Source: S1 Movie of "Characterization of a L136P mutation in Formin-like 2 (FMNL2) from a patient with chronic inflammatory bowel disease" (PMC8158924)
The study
The authors examine a variant of the formin FMNL2, a protein that nucleates and assembles actin filaments, found in a child with early-onset bowel disease. They express normal or mutant FMNL2 in cultured cells and compare its regulation, its location and actin-dependent cell behaviour.

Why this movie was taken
It is the wild-type condition of a live cell-spreading assay. Mouse NIH/3T3 fibroblasts stably carry doxycycline-inducible wild-type human FMNL2 tagged with GFP (green) and constitutive LifeAct-mCherry, which labels actin filaments (red; green and red overlap appears yellow). Cells were trypsinised and put in an untreated chamber slide at 37°C and 5% CO2; imaging began as they started to adhere. It is a single merged panel. Frames are confocal maximum-intensity projections of z-stacks (63x oil objective), taken every 6 min; the printed clock (h:min) runs from 00:06 to 01:48. No scale bar is visible in the frames seen.

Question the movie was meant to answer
How do the shape, area and edge of the cell, and the distribution of FMNL2 and actin, behave over time after the cell contacts the surface?

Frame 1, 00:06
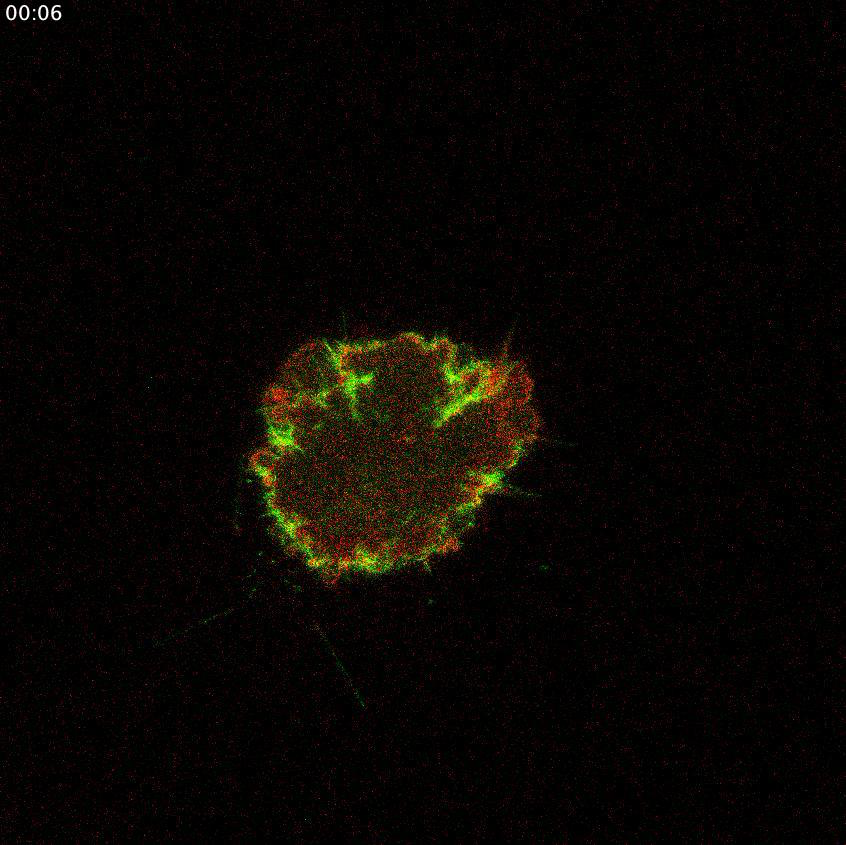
This mouse fibroblast has just been detached and must rebuild its adherent shape. Normally, integrins grip the surface and signal through Rac and Cdc42; Arp2/3 then builds branched actin that pushes out lamellipodia, while formins elongate unbranched filaments. From other work, FMNL2 is anchored to the plasma membrane by N-terminal myristoylation, held inactive by contact between its two ends, and opened with the help of Cdc42, supporting filopodia and lamellipodial protrusion. This wild-type movie sets the reference against which the patient variant's effect on location and spreading can be judged.

At 00:06 the cell is still compact and roughly round, with no broad, flat lamella. FMNL2-GFP already lines much of the scalloped cell border and is weak in the interior, consistent with membrane targeting, though location alone does not show that it is active. It also marks streaks running inward, probably folds of surplus membrane, which a projection would flatten into the cell's interior. LifeAct overlaps FMNL2 along parts of the rim but dominates in several lobes, most clearly on one flank, so actin-rich protrusions need not carry the most FMNL2. Thin processes, some long and visible mainly by FMNL2, reach beyond the body; they could be filopodia exploring the substrate or membrane tethers.

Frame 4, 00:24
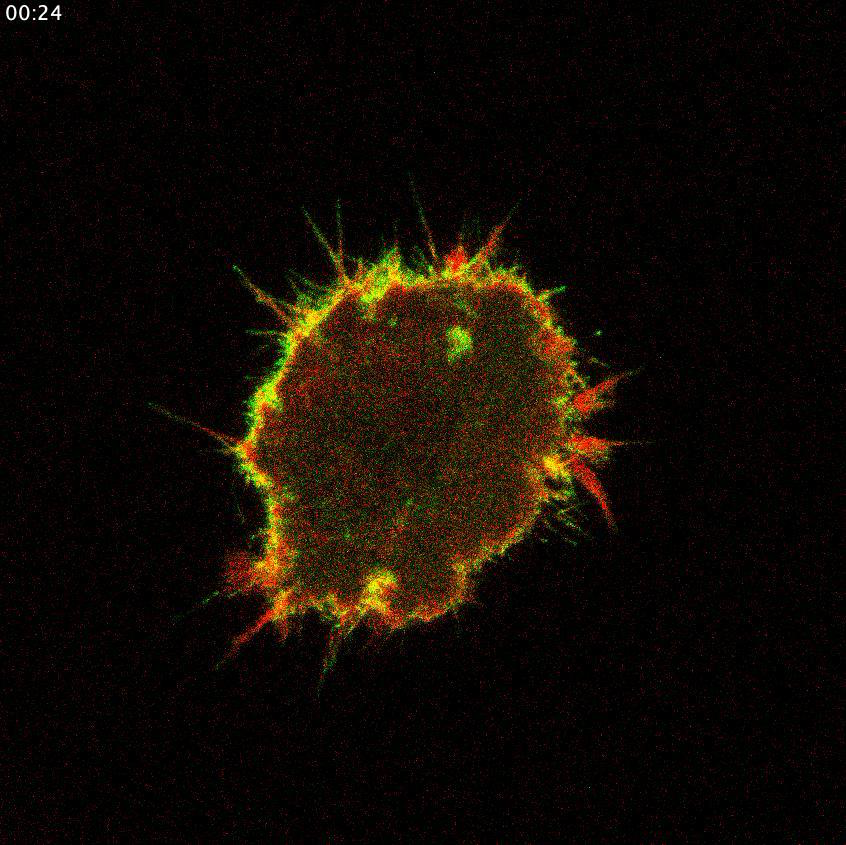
The fibroblast is now spreading fast, switching from blebbing to protrusion built on actin filaments. Its footprint roughly doubles in 18 minutes. On one flank it pushes out rounded, thin-rimmed lobes at 00:12 and 00:18, probably blebs inflated by cortical pressure; by 00:24 these have gone and LifeAct-rich spikes stand there instead. Some of the LifeAct-dominated lobes I called actin-rich at 00:06 were therefore probably early blebs.

Spikes and filopodia now radiate from much of the border. LifeAct is strongest in their bases and thick shafts, while FMNL2 extends along several thin outer segments, a position compatible with filament elongation or simply with membrane binding. FMNL2 still lines the edge, now overlapping LifeAct more continuously. The inward FMNL2 streaks separated lobes at 00:12, then shrank to a few patches as the cell widened, supporting the idea that folded membrane is being used for spreading; in other cells, folds and blebs supply early spreading (PMC3728925), though delivery of internal membrane could also contribute. Folding is not only lost: a new streak carrying both markers indents the opposite, previously smooth border at 00:18 and has become a compact bright patch by 00:24.

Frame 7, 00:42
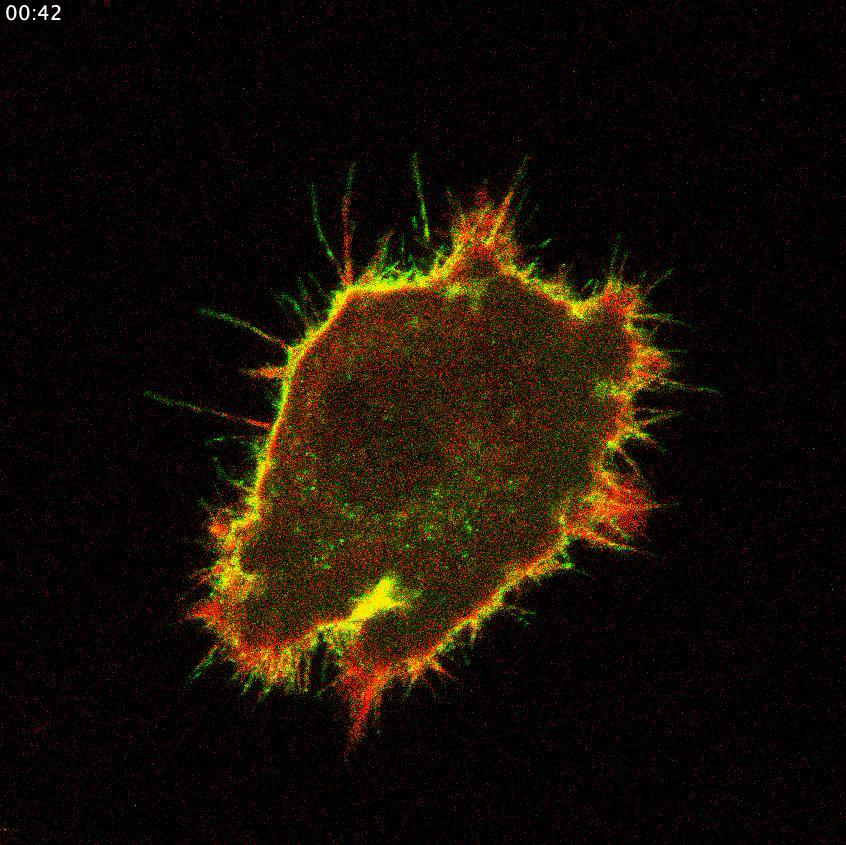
The fibroblast breaks its round symmetry and stretches along one axis, enlarging its footprint by about 40% in 18 minutes. It gains ground around most of the border, most at two opposite ends, while one flank alone stays put or draws in slightly and straightens. FMNL2 and LifeAct form a smooth, nearly continuous band along that flank, probably cortex under tension. One filopodium there keeps its tip in place while the edge recedes, so it is probably anchored to the substrate.

Elsewhere, LifeAct-rich spikes broaden into webbed fans, as expected if branched networks fill between bundles; FMNL2 is comparatively weaker in them. A small bleb at 00:30 has gone by 00:36, so the switch from blebbing was incomplete.

One older FMNL2 patch disperses, but the patch that grew from the 00:18 streak enlarges and intensifies with LifeAct beside a notch in the edge. Spreading therefore does not simply empty every fold; this one may be a deepening infolding of the edge or an actin-rich ruffle. FMNL2 puncta become clear beside the darker, probable nuclear region, perhaps endosomes or Golgi-derived vesicles; other work places FMNL2 at the Golgi and on vesicles (PMC5575334).

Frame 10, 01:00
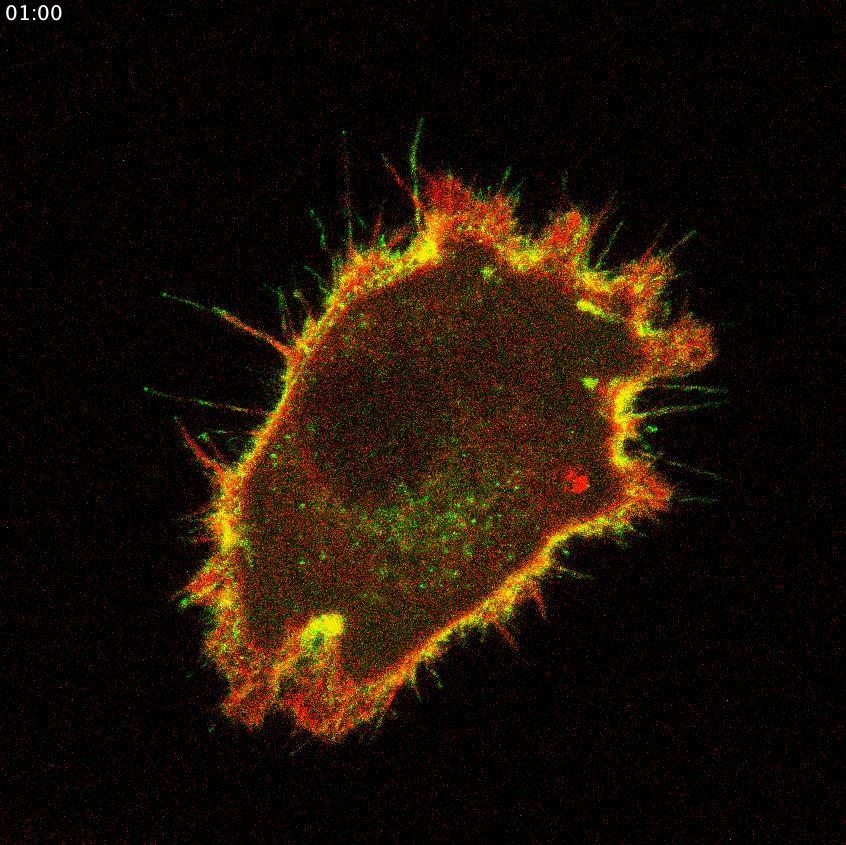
The fibroblast is turning its spiky border into ruffled, sheet-like protrusions, while its footprint grows more slowly than before, by about 15%. Webbing widens between spikes at both ends, probably through branched actin growth. Protrusion cycles locally: a large LifeAct-rich fan is prominent at 00:48, then shrinks as a neighbouring lobe takes over. At another corner, the cell body fills much of the fan present at 00:42, so some protrusions are consolidated.

FMNL2 is strongest with LifeAct at the bases of these fans, not their outer margins; the thicker body edge could add to this in projection. Several filopodia persist, with FMNL2 at some tips. One tip barely moves for 18 minutes, supporting anchorage.

The bright patch I discussed at 00:42 proves to sit at the inner end of a cleft. Lobes flank the cleft and then largely bridge it, favouring folded edge membrane. FMNL2 puncta gather more densely beside the nucleus, consistent with endosomal or Golgi traffic. A LifeAct-bright body lacking matching FMNL2 enrichment, absent at 00:54, lies within the cell's outline near one corner at 01:00; its sudden arrival suggests a cell fragment landing on or being taken up by the cell, or a vacuole holding tag.

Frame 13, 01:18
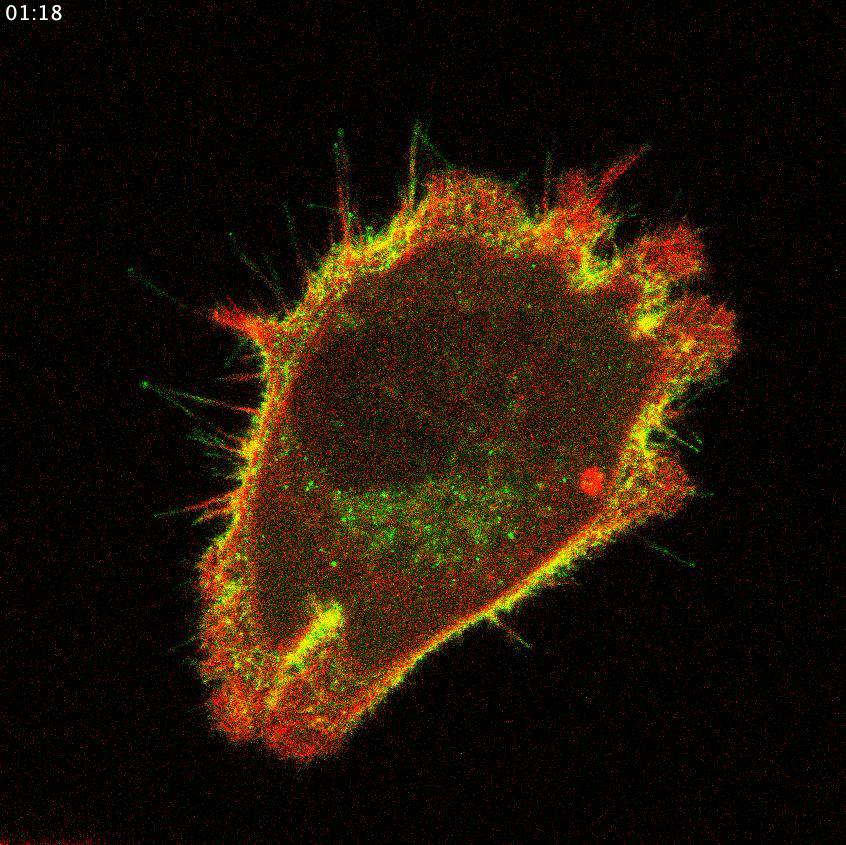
The fibroblast keeps enlarging at nearly the previous pace, by about 12%, adding new area mainly through its fans. Opposite the tapering end that holds the cleft, LifeAct-rich fans widen and advance, and the cell fills in much of the concave edge between two of them. FMNL2 and LifeAct still overlap most strongly in the notches and bases, while the fans' outer parts remain LifeAct-dominated. This suggests that bulk sheet growth there does not need FMNL2 at high density, though low levels could suffice; in other work, NIH/3T3 cells depleted of FMNL2 and FMNL3 still form lamellipodia, but narrower and with less actin (PMC5364437).

One long flank loses most of its spikes and straightens into a smooth band rich in both markers, probably tensioned cortex between adhesive ends. On the opposite flank, a spike thickens into a LifeAct-rich wedge, and one FMNL2-tipped filopodium stays in place, again suggesting anchorage.

Two inner FMNL2 patches near the advancing edge disappear, and the cleft closes into a straight seam, both consistent with unfolding or merging membrane folds. FMNL2 puncta form a slightly denser cluster beside the probable nucleus. The LifeAct-bright body, now a single sphere, persists; a lysosome or vacuole holding tag and an adhering or engulfed cell fragment both remain possible.

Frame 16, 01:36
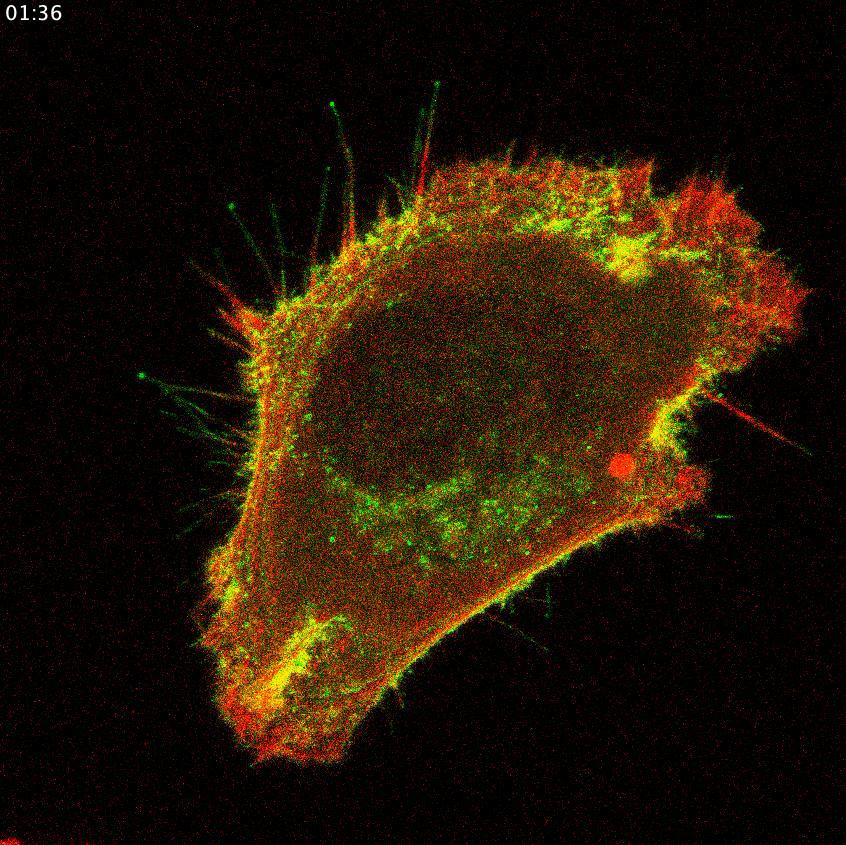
The fibroblast now concentrates its spreading at one end, where separate fans fuse into an almost continuous ruffled sheet. The cell fills the gaps between fans and carries this front outward, while the opposite tapering end barely moves and the edges beside it draw in slightly, so its asymmetry increases. LifeAct flares in one fan at 01:24, then the front evens out, suggesting a local burst of actin assembly, probably branched. The outer sheet stays LifeAct-dominated. FMNL2 and LifeAct remain bright in the former notches, now enclosed as inner patches, probably ruffles or trapped membrane folds.

Two filopodia beside the front lengthen with FMNL2 dots at their tips, compatible with formin-driven elongation. A new spike beside the concave edge is mostly LifeAct, with only weak FMNL2 continuing to its thin tip; it reaches beyond the fan's earlier margin, so it is not simply a retraction fibre, and strong FMNL2 enrichment is not universal.

Inside the many-filopodia flank, lines parallel to the edge develop, crisp in FMNL2 and fainter in LifeAct: perhaps FMNL2 on actin bundles, or membrane ridges. The seam at the tapering end broadens and frays, so the merging I suggested at 01:18 was incomplete. The FMNL2 cluster lies as a crescent along the probable nucleus but hardly changes in area or brightness, so accumulation there has levelled off.

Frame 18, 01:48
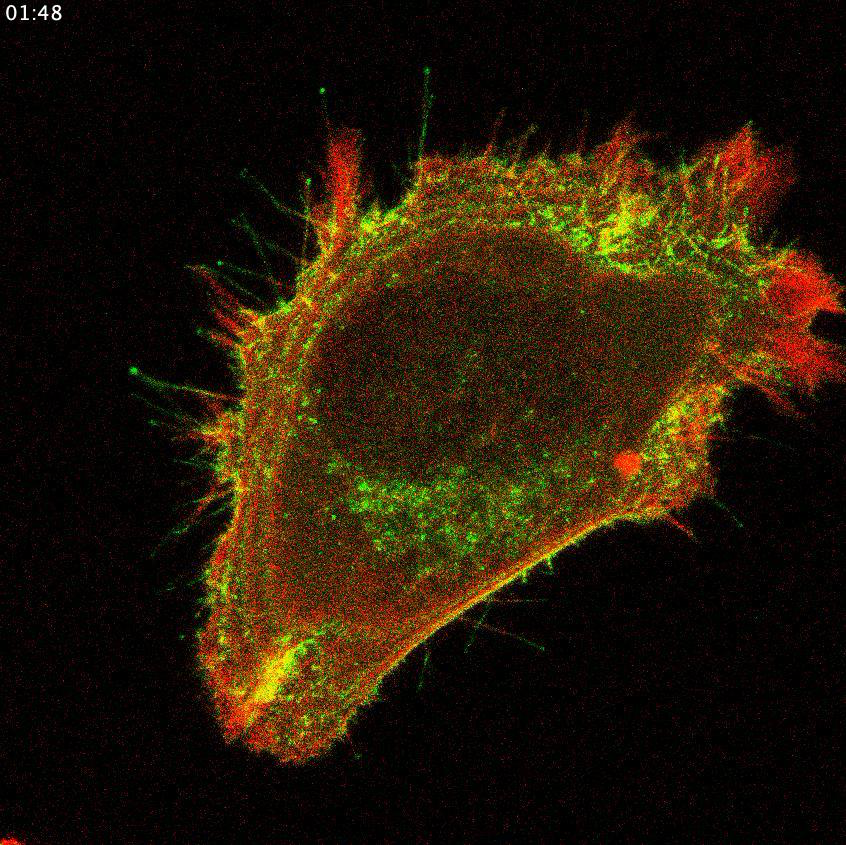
The fibroblast splits its newly fused front again, showing that its protrusion remains cyclic. The sheet is still broad at 01:42; by 01:48 separate LifeAct-rich lobes have surged outward with gaps between them, consistent with local bursts of branched actin assembly. The footprint grows by at least 11% in 12 minutes, with the leading lobes running out of the field. These lobes carry little FMNL2, which concentrates behind them in fine streaks, perhaps bundles, small ruffles or folds.

In the neighbouring concavity, the LifeAct spike fades and a LifeAct-dominated lobe pushes out at 01:42; by 01:48 a sheet containing both markers fills the gap. LifeAct therefore leads here too, with FMNL2 more evident once the sheet has filled in. On another flank, a LifeAct wedge grows around a filopodium's shaft while its FMNL2 tip stays beyond, suggesting that filopodia can template wider protrusions.

The lines parallel to the many-filopodia flank become clearer, still sharper in FMNL2 than in LifeAct; contractile arcs decorated by FMNL2 or membrane ridges could explain them. The tapering end still barely advances, and FMNL2 puncta remain beside the probable nucleus. This wild-type cell ends still actively remodelling, with FMNL2 enriched at filopodial tips, folds, parallel lines and cortex rather than uniformly wherever actin assembles.

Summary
The fibroblast spreads by laying out membrane over a cortex and protrusions built from actin. In other work, Cdc42 helps open membrane-anchored FMNL2, which elongates filaments, while Arp2/3 builds branched sheets. At 00:06 the cell is round, with FMNL2 along its border and inward streaks, probably membrane folds. Bleb-like lobes at 00:12–00:18 give way to LifeAct-rich spikes by 00:24. By 00:42 the cell has lengthened along one axis, with filopodia around a smooth cortical band. By 01:00 webbing joins spikes into ruffled fans. The cell then concentrates growth at one end: fans fuse into a near-continuous sheet by 01:36, then separate into LifeAct-rich lobes by 01:48, while the opposite tapering end barely advances. One flank straightens, probably under tension; parallel lines inside another, sharper in FMNL2 than in LifeAct, suggest decorated actin arcs or membrane ridges. FMNL2 persists along the cortex, in folds and at some filopodial tips, and its puncta gather beside the probable nucleus.

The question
The movie answers partly. The cell turns from round (00:06) to elongated (00:42) to an asymmetric shape with one broad front (01:36–01:48). Its footprint doubles by 00:24, reaches about 2.8 times by 00:42 and at least 4.4 times by 01:48, when its front leaves the field. Its edge changes from scalloped to spiky to ruffled and lobed, cyclically. FMNL2 and LifeAct overlap at the cortex and fan bases (00:42–01:00), but LifeAct dominates many outer lobes (01:36, 01:48) and FMNL2 marks filopodial tips. One cell, projected stacks and no scale bar limit measurement, and this movie cannot show that FMNL2 drives these changes. In the companion L136P movie, the mutant protein lies mainly in the interior and its cell has a smoother edge, yet a neighbour without clear FMNL2-GFP also makes LifeAct-rich fans and spikes, so visible tagged FMNL2 is not required for them.

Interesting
First, a LifeAct-rich wedge grows around a filopodium whose FMNL2 tip remains beyond it (01:36–01:48). Filopodia may template wider protrusions. Confidence is low to moderate, from few examples; faster imaging with Arp2/3 inhibition and an adhesion marker would test it.

Second, FMNL2 puncta become clear beside the probable nucleus by 00:42; their cluster grows about 1.7-fold by 01:00, then nearly levels off. They could be endosomes or Golgi-derived carriers (FMNL2 reaches both the Golgi and vesicles in other work, PMC5575334), although new synthesis could contribute. Accumulation is clear, identity uncertain; test with Rab and Golgi markers, photoconversion and myristoylation-deficient FMNL2.

Third, an inward streak formed at 00:18 becomes a notch by 00:42, a cleft by 00:54 and a seam by 01:18 that stays rich in FMNL2 and LifeAct through 01:48, at the end that stops advancing. It may be a persistent fold or ruffle holding reserve membrane, or a local tension structure. Confidence is moderate for a fold, low for function; a membrane dye, z-sections and hypotonic stretching would test it.

